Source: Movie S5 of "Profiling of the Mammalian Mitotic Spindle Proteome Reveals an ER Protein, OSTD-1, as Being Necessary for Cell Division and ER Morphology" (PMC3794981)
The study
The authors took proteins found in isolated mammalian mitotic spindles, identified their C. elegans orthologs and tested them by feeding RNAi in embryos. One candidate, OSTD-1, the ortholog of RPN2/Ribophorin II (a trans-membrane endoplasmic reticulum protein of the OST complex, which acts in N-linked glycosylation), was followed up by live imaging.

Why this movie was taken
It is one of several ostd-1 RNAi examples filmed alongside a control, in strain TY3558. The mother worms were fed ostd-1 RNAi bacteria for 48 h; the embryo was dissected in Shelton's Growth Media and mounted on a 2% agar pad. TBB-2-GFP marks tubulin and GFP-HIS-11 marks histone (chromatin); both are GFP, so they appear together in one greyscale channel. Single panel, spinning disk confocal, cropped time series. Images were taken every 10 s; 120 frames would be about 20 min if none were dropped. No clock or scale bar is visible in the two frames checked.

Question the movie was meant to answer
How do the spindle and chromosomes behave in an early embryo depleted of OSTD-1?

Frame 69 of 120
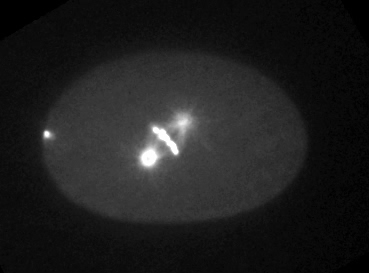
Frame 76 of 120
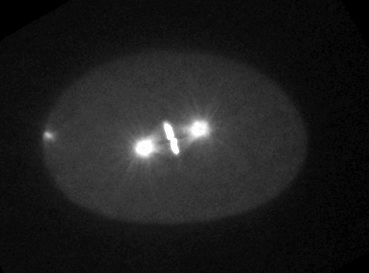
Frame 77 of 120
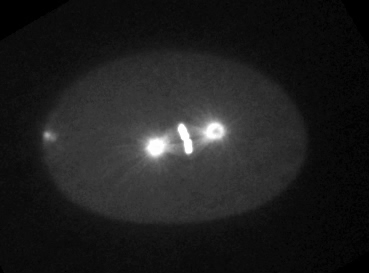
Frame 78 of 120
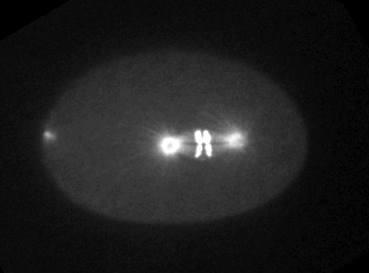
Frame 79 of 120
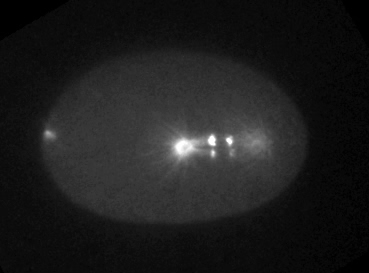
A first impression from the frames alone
The two anterior nuclei trace back to a break in the metaphase plate, so the parental genomes may never have mixed. Seen: the plate is kinked or waisted near its middle at frames 69-77. At frame 78 both sister sets show a gap at the same place. The gap persists as two spots per set at frame 79 and as two lobes at frames 82-92, and the anterior set becomes two rounded nuclei by frame 96. The split therefore seems to precede nuclear reassembly. Before breakdown, the oocyte set lies anteriorly and the sperm set posteriorly (frames 52-58). The tilted plate runs along that same direction at frame 69, so its anterior-lying end is probably maternal and its posterior-lying end paternal. After the spindle turns, this would make the anterior nucleus farther from the persistent furrow notch maternal and its neighbour paternal. Established: paired nuclei follow delayed or defective envelope breakdown (PMC7544505, cited in the notes). Inference: membrane left between the pronuclei keeps the two sets side by side through mitosis. This would fit depletion of an ER membrane protein. The notes mention the matched gaps and the paired nuclei but do not join them into one history.

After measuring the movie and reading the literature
Parents' chromosomes may stay apart after first division
In one worm egg depleted of an ER protein, the chromosomes on the first spindle keep a waist where two groups met, and the front daughter then forms two nuclei, as though the egg and sperm genomes had not merged; the parental origin and any membrane between them were not labelled.

What could not be tested comes first: S5 has neither a membrane marker nor a parental label, and the ER-marker movies could not be opened. Cause and parental identity are therefore inferred.

In the worm zygote, oocyte and sperm pronuclei meet and share one spindle. Normally the envelopes between them open as the plate forms, and each daughter gets one mixed nucleus. If they persist, the parental sets travel side by side and give paired nuclei (PMC7544505).

In S5, an anterior and a posterior chromosome group at frames 58-66 become the two arms of the plate. A waist sits at 0.50-0.59 of plate length in all ten frames from 68 to 77, divides both sister sets at 78, and marks the anterior set to 84. It is unmeasurable at 85-89, then returns and deepens into two round nuclei by 94-96. 'Break' overstates it: the intensity dip is 9-13%.

The control plate starts with a deeper waist (0.26-0.42), which heals to above 0.9 before anaphase; each daughter has one nucleus. What differs in S5 is persistence of a normal early boundary.

Pairs occur in at least one daughter in 3 of 3 interpretable RNAi movies and 0 of 2 controls. But the plate waist leads to a pair in plane in only 1 of 3: S2 lobes are seen by eye, and S6 has no waist. These movies were chosen as examples, so no frequency follows. Fig 4J shows an ostd-1 embryo with single nuclei in plane. The S5 posterior nucleus looks two-part late on, but three tests did not separate it from control texture.

Late or incomplete envelope removal is the best explanation. Fig 4H may show a central ER line in anaphase that the control lacks, but stage and plane are not matched. The main rival is mis-segregation: ostd-1 RNAi is already known to give trailing DNA, micronuclei and multinucleate cells (PMC3653792), and S7 shows many karyomeres. Two similar-sized nuclei preceded by lobes, without visible trailing DNA, make this less likely for S5.

The source paper displays the S5 pair (Fig 3B j) but describes only tilt, and ties the S2 multinucleate embryo to furrow failure although a pair is already present in panel i. It notes two karyomeres per daughter in one embryo of 41. This is probably a new case of a known kind, pending membrane and parental labels.

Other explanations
1. Mis-segregation or reassembly defect giving micronuclei/karyomeres regardless of parental origin (about 0.25). For: PMC3653792 reports trailing DNA and micronuclei after ostd-1 and ribo-1 RNAi; S7 has many karyomeres; the paper itself says 'karyomeres'. Against: S5 shows two similar-sized nuclei, no trailing DNA seen, and lobes before rounding.
2. Ring-like or incompletely congressed plate seen in one section, unrelated to the pair (about 0.1). For: control plate has a deeper early waist; S6 forms a pair without one. Against: it heals in the control and persists in S5.
3. Cytokinesis failure bringing daughter nuclei together (under 0.05 for the S5 pair). Against: pair forms at f94-96 with the posterior nucleus far away; in S6 a bilobed anterior nucleus coexists with the posterior one at f108-109; in S2 lobes exist by f58-66 and the posterior pair is visible by f94 with the furrow present.
4. Focus or clipping alone (under 0.05): focus hides or reveals lobes (one of the pair leaves the plane by f113) but does not make two round nuclei tracked over 10 frames.

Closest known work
PMC7544505 (passages opened): persistent lamina/envelope in plk-1 or lmn-1 8A zygotes; aligned plates still segregate as four DNA masses and give paired nuclei; photoconversion proves parental identity. Same morphology; differs in gene, and has the membrane and parental labels missing here.
PMC3653792 (passages opened): same gene family and gene; ribo-1 and ostd-1 RNAi give multinucleate cells (attributed to cytokinesis failure), trailing DNA and micronuclei. No paired parental nuclei or plate gap in the passages read.
PMC8956289, PMC10355831, PMC10488725: abstracts only.
Audhya 2007 and Rahman 2015, cited by PMC7544505, not opened.
Left as new: the possible link of OSTD-1 depletion to unmerged parental genomes.

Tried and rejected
Two line-contrast tests and a solidity test of the S5 posterior nucleus did not exceed control texture. The solidity test does find the visible anterior pair. Intensity-dip profiles are limited by clipping and by poles merging with the chromatin. K-means split of the pair fails at f93-94 by catching the centrosome. S2 waist values overlap control S1 (0.84-1.0), so S2 rests on lobes seen by eye. S10 could not be opened.

